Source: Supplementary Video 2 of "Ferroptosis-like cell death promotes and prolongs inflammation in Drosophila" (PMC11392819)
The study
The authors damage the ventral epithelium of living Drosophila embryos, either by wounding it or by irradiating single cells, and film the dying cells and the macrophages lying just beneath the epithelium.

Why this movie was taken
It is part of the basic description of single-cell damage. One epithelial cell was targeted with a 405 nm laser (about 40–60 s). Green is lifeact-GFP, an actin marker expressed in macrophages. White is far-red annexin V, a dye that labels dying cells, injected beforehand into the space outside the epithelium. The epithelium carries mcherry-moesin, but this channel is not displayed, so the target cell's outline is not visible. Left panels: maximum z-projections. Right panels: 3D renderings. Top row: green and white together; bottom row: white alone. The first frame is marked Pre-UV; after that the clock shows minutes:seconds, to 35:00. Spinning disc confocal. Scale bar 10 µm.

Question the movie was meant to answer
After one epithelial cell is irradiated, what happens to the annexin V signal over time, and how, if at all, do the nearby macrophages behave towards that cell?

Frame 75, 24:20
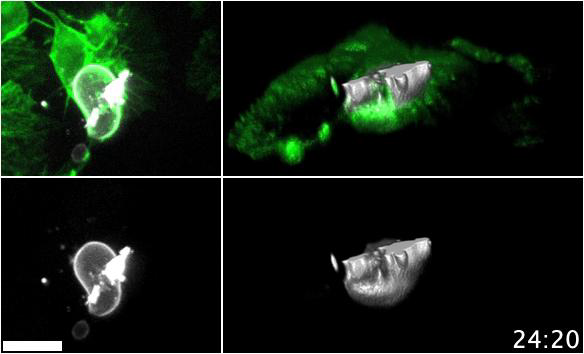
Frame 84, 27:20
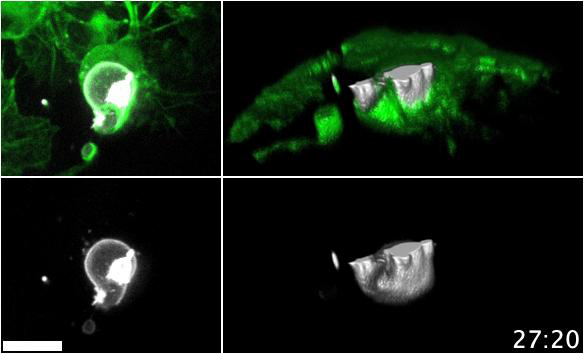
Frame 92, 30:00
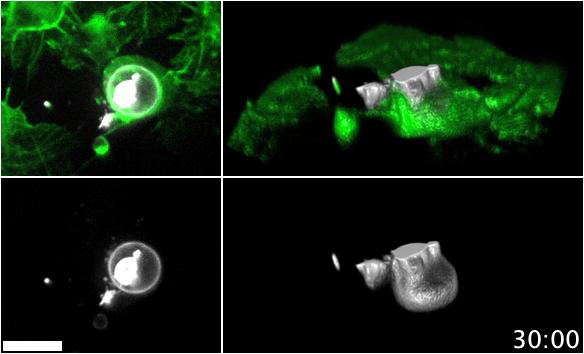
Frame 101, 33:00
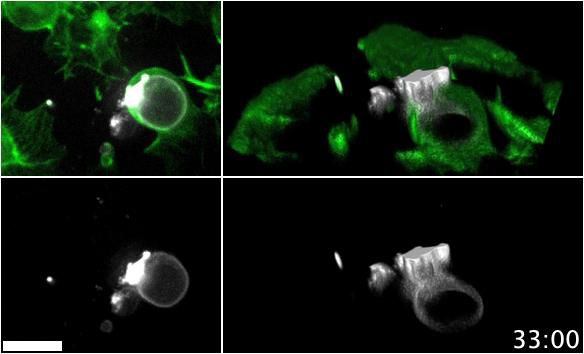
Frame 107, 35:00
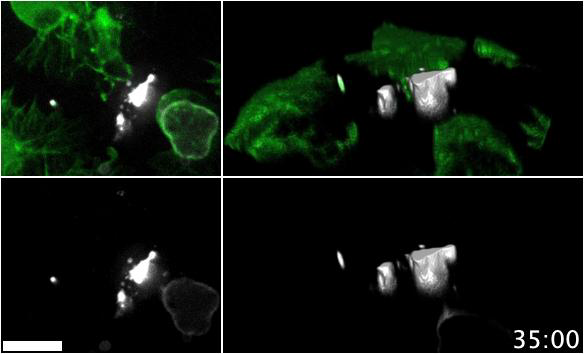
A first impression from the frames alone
The corpse divides: the macrophage carries off a large thin-walled sac and leaves a dense annexin-rich remnant. Seen: a smooth sac about 8–9 µm wide slides out from under a saturated annexin V patch, stretches into a neck (33:00–33:40), and separates by about 34:40. The patch and a smaller fragment stay behind. The patch descends from the first-labelled cell outline. Inference: clearance here looks more like tearing off a swollen compartment than eating a whole corpse. The remnant may hold compacted cytoplasm, membrane, junctions or the nucleus. If the nucleus stays in the epithelium, the part most likely to release danger signals would escape uptake, at least to 35:00.

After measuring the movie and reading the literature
Macrophage tears corpse free, leaving annexin scar behind
In this one filmed corpse, a macrophage carries away the swollen body of a dying skin cell while a bright annexin-coated stump stays behind, an event the paper itself describes and shows, almost certainly from this very cell.

When a single skin cell of the fly embryo is killed by light, it swells, is pushed out below the epithelium and is wrapped by a macrophage. The first reader noticed that here the macrophage finally takes only the swollen sac and leaves a dense annexin V patch behind.

Two tests that a strong claim needs are missing. No nuclear or junction marker is displayed, so the content and origin of the remnant cannot be tested in this movie. And full separation is not proven: the gap stays at about 25 of 255 grey levels, against 0–2 in control directions.

With that limit, the observation holds for this one corpse. The sac rounds up to about 9 µm, slides from under the patch, draws out a neck at 33:20–33:40 and is a separate shape at 34:20–35:00. The macrophage goes with it: its signal around the patch falls from 68 to 0.5 between frames 97 and 105. The patch and a smaller fragment are left, moving only 1.2–1.3 µm over the last ten frames, while a separate dot moves 0.7 µm.

The interpretation, tearing off a swollen compartment, is the authors' own. Extended Data Fig. 1c shows z-slices at 34 minutes with bright debris at the epithelial surface and the sac inside a departing macrophage, and calls the debris a scar from the epithelial tether. The text says that even apparently intact engulfment was achieved by tearing the corpse from its tether. The legends make this almost certainly the same cell.

The tear itself repeats in 0 of 3 other movies opened. A bright patch at one end of the corpse appears in 2 of 2 single-cell movies: in Video 7 it outlasts a collapsed sac to two hours, and in Video 4 it is still joined to the sac at 30 minutes. In one macrophage-depleted embryo the patch is on the sac at 60 minutes but not at 120, so macrophage pulling may not always be needed.

The further suggestion that the nucleus stays behind is untested. Two SYTOX-stained, untorn corpses disagree: in Video 4 the stain is within the sac outline, mostly beside the patch; in Extended Data Fig. 3c it is within the bright annexin end.

In short: a real event, correctly described, already reported and illustrated in the source paper. Only the content of the scar is open, and this movie gives no evidence on it.

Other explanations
These are not mutually exclusive.
1. The sac detaches without macrophage force and is then carried off: about 15%. For: macrophage-depleted embryo, patch on the sac at 60 min but not at 120 min (n = 1; stills do not show how it was lost). Against: here the neck and the macrophage's departure coincide, and the authors state tearing.
2. Still joined by a thin link, or only a focus/projection effect: about 10% for a purely optical effect; a persistent thin link cannot be excluded. For: raised signal in the gap, dimming sac. Against: sideways displacement, outline separate by eye at 105–107, authors' z-slices.
3. The patch is only extracellular dye aggregate: about 5%. Against: it descends from the first-labelled outline (supplied frame sheets) and the paper traces it to the tether. An unengulfed annexin cap in Fig. 2h carries 4-HNE, in a different corpse.
4. The patch holds the nucleus: about 25%, cannot tell (1 of 2 SYTOX corpses for, 1 of 2 against).

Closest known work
Nearest: PMC11392819 (source; opened by passages and figures): same event, almost certainly the same cell, with z-slices and the words tether and scar. Nothing about the event is left as new; only the scar's content (nucleus or not) is unaddressed in what I read.
PMC7262594 (opened by passages): UV-irradiated epithelial cells in the fly embryo; scar and arp3 mutant macrophages nibble at corpses for hours, controls envelop them; no tether remnant in the passages read.
PMC10952863 (review, opened by passages): fly embryo efferocytosis; no torn tether in the passages read.
PMC4553390 (not opened, abstract only): microglia clearing remnants of UV-killed zebrafish neurons.

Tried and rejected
Timing the split by area: it depends on the threshold (by frame 101 at threshold 60, about frame 104 at 20), so no single time is claimed. Looking for a truly dark gap: none found.
SYTOX in Video 4 as a guide to the nucleus: overlap with the saturated patch is 10–28% at frames 14–26 and 0–2% at frames 30–62. That script had a 2 px offset between panels, not rerun, and the saturated patch is down to 29–46 px by frames 58–62, where stain and bright annexin still touch by eye, so these percentages are weak. The 'within sac outline' value of 1.0 (five frames, panels aligned) is a 2D projection and cannot separate depths.
Patch shrinkage in Video 7 (to 195 px at frame 202): display range seems to change, so not read as clearance. The fixed 4.1–4.3 µm² object at x = 0 in a check was ignored as part of the panel.

